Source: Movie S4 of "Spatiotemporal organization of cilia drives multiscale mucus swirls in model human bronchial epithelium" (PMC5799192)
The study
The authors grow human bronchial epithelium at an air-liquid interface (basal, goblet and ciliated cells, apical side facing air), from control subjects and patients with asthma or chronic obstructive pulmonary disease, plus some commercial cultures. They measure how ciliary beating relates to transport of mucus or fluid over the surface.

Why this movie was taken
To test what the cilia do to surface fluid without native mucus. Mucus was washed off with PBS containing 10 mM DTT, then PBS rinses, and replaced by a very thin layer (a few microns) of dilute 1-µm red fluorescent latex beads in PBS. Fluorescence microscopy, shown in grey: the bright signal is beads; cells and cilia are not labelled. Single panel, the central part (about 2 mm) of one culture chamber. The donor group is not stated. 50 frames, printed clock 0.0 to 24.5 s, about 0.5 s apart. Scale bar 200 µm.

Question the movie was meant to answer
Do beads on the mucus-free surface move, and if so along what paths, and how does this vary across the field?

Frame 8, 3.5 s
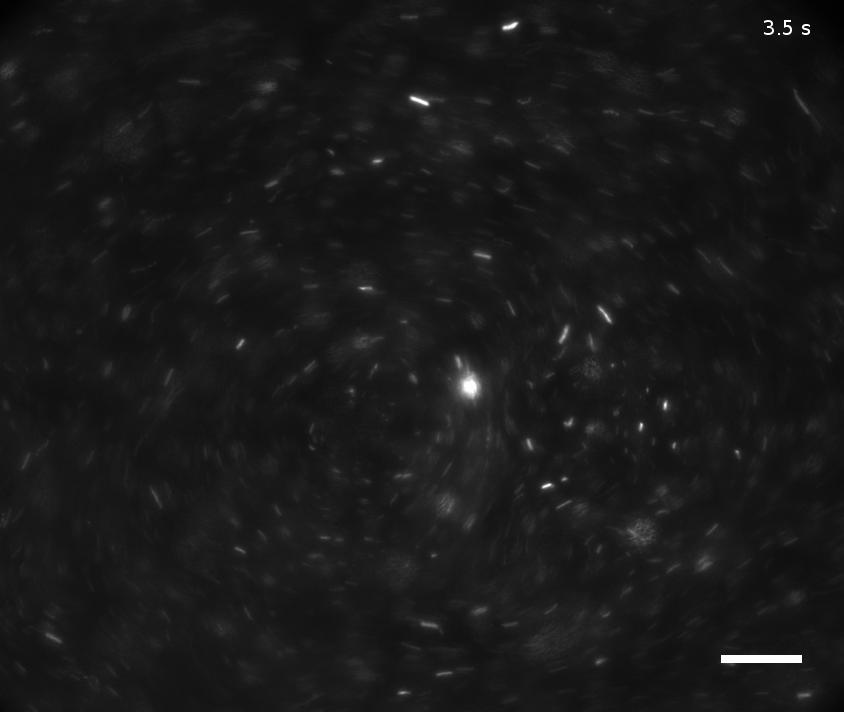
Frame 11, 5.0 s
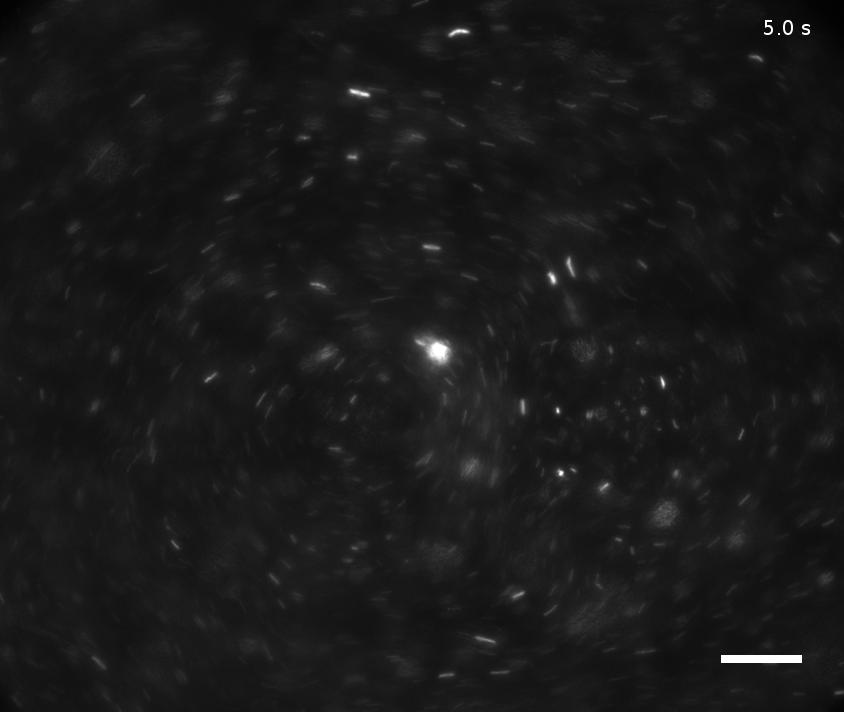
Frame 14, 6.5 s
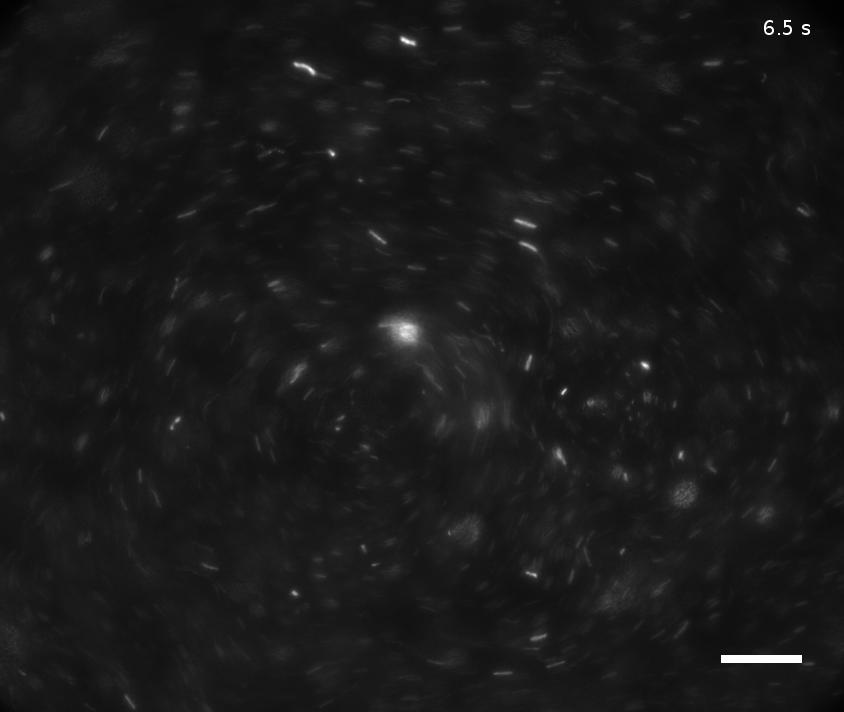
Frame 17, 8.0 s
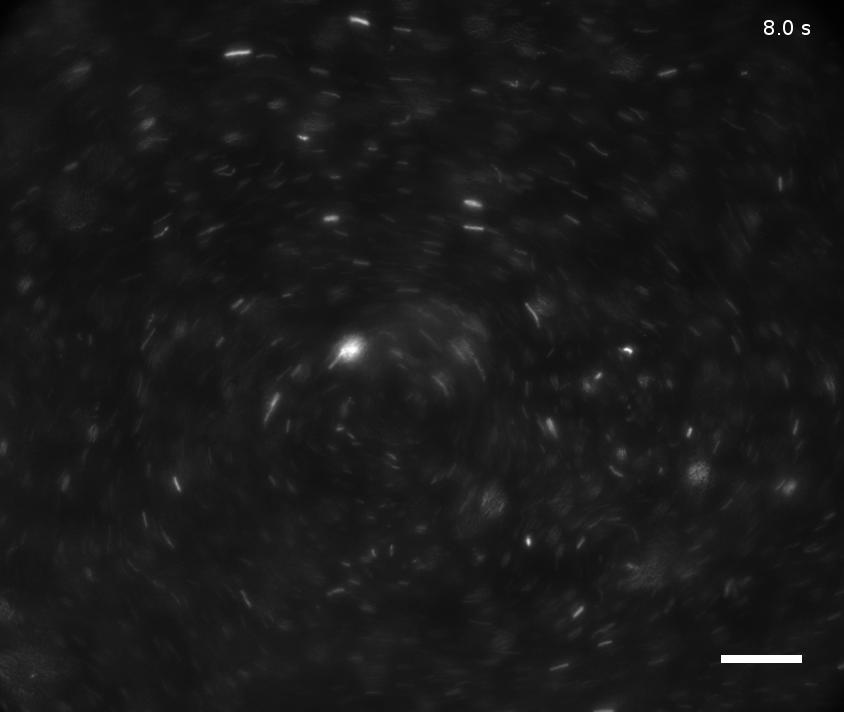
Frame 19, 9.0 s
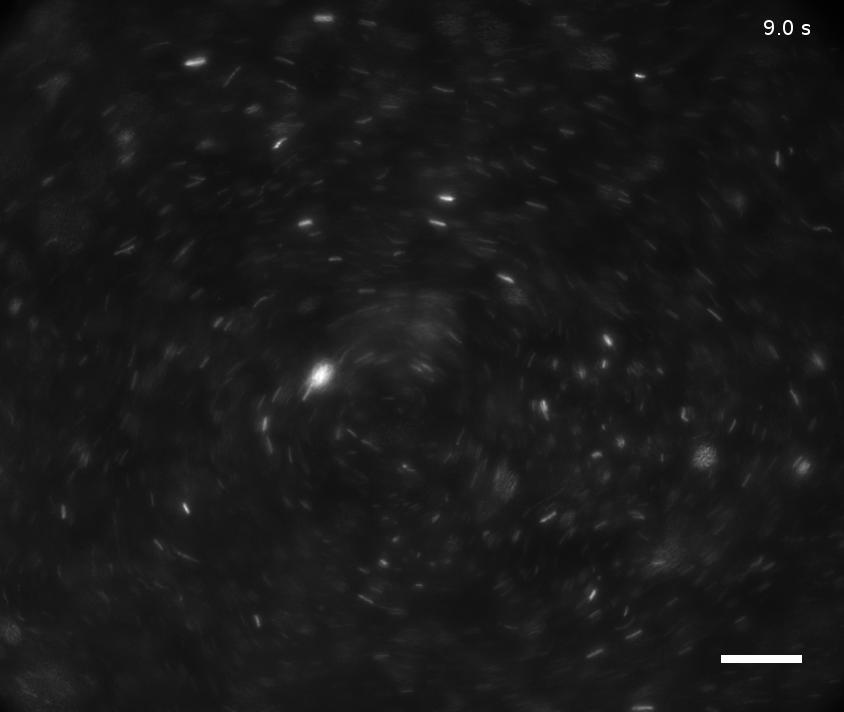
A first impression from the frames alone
The vortex has a nearly rigidly turning core inside an outer zone of nearly constant speed. Seen: the core clump traces about half a small loop, some 35 µm in radius, in 6 s at about 20 µm/s or less, while the aggregate at about 170-260 µm takes 16-17 s per lap at about 65-120 µm/s. Their angular rates are similar. Beads two to three times farther out mostly travel no faster than the aggregate. Established: in a film only microns thick over a driving surface, hydrodynamic averaging should extend over lengths comparable to film thickness, not hundreds of microns. Inference: if the film really is that thin, the gradual core needs another cause: stroke alignment or ciliation falling gradually over many cells (a broad defect core), leftover gel coupling the cells, or locally deeper liquid.

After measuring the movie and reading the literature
Washed-cell vortex has a broad, slow core
In one movie of beads on washed airway cells, the liquid turns almost like a solid disc out to about 120 µm from the vortex centre and moves at roughly constant average speed beyond about 200 µm; focus changes hint that the liquid is tens of microns deep, which could by itself make the core that broad, but depth was never measured.

What is not tested comes first: nobody measured how deep the liquid was, at what height each bead swam, or how the cilia beneath were ordered. This is one vortex in one movie, and no second washed-bead movie exists.

If cilia drove a film a few microns deep at full strength right to the centre, beads would reach full speed within microns of it. They do not. Within 120 µm, 27 of 29 single beads move slower than 45 µm/s, against 84 of 283 farther out, at 200-450 µm. Average speed climbs roughly with radius to about 120 µm and levels near 50-60 µm/s by 200-250 µm. A saturating curve gives a core length of 106-126 µm whichever plausible centre is used. Simulated vortices with no core or a 30 µm core were told apart by a tracker that assumes no flow, though in the real movie that tracker found few beads inside. One correlation measure, weighted to fine detail, suggested a smaller core.

The first reader's comparison was weaker. The aggregate runs about 1.4 times faster than single beads at the same place, so the rigid zone ends well inside its track, and the central clump is probably out of focus. The outer zone is uneven.

The reader's argument needs a film only microns deep. The movie speaks against that, indirectly. A bright object sharpens and blurs as it travels, and 235 of 425 strongly blurred beads have a sharp bead within 100 µm in the same frame. With the objective unstated, the blur implies some 55-150 µm of height. Liquid about 80 µm deep over an ungraded circular carpet would give the measured core. But a plain saturating curve fits as well, and sharp and blurred beads did not show the difference in core width that could have confirmed it.

The main rival is a drive that weakens gradually towards the centre. The authors found this in all six swirls they plot, under mucus. It may act here too. Leftover gel is unlikely.

In the paper's mucus movies, three of three swirls keep a near-constant angular rate to or close to their edge. The washed surface differs outside the core; the paper shows its tracks (Fig. 3A) but I found no speed profile. Rotation with speed linear in radius was already known for mucus.

Verdict: the core is real in this movie but smaller than claimed. A special biological cause is possible, not required. Film depth, or beads at one known height, would decide.

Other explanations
1. Graded ciliary drive, a broad defect core (about 0.35 as main cause; may act together with depth). For: in 6 of 6 swirls the paper plots, active-cilia density and tangential alignment rise with radius (Fig. 5B-D; text), including the inner 200 µm of two chamber-spanning ones. Against: those are commercial cultures under mucus and not shown to be this one; cilia are invisible here.

2. Leftover gel (about 0.08). For: mucus swirls turn as solids. Against: DTT wash and five rinses; rigidity is lost beyond about 120 µm; core angular rate about 0.4 rad/s against about 0.02 in the mucus of S5, which appears to be the same sample by the Fig. 3 legend.

3. Drift, averaging or tracking artefact (about 0.05). Against: controls in checks. Not fully closed, because inner tracks are few.

4. Tracers of different size or height: real in the aggregate-versus-clump comparison, but the core persists in single beads, sharp or blurred.

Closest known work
Nearest, PMC5799192 (source, opened): same kind of swirl, solid rotation in mucus and graded drive. What is left: a speed profile for the washed surface, with a core and a constant-speed rim.
PMC4975472 (Vasquez 2016, opened by search words): beads on bronchial culture mucus; linear velocity against distance from the centre (Fig. 2B, from its legend), approximately linear; simulated depth 50-100 µm. Differs: mucus, solid rotation imposed at the base.
PMC7242329 (Gsell 2020, opened by search words): hydrodynamic swirl model with an interaction length; no washed-bead core profile in the passages read.
PMC509095 (Matsui 1998): not available.
PMC5510807 (beads over nasal cells in water): seen in search only.

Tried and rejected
Height dependence of speed: fine-band correlation was slower than coarse near the centre (local coarse/fine ratio 1.3-1.7 within 250 µm, about 1.1 outside), but tracks gave Spearman 0.23 (p=0.23) within 120 µm and 0.20 (p=0.046) at 120-250, local blur/sharp ratio about 1.0, and the core fits went the opposite way. Not claimed.
Fine-band polar profile: it reaches about 25-30 µm/s by 45-55 µm and stays near 30 outside, which read literally means a smaller core; I set it aside because its band is patchy and weighted to the slow right-hand patch, but it counts against a single core size.
Predictor-free chains: too few inside 150 µm to stand alone.
Aside: beads turn counter-clockwise here and mucus in S5 clockwise; two cameras are named in Methods, so a mirror image is possible.

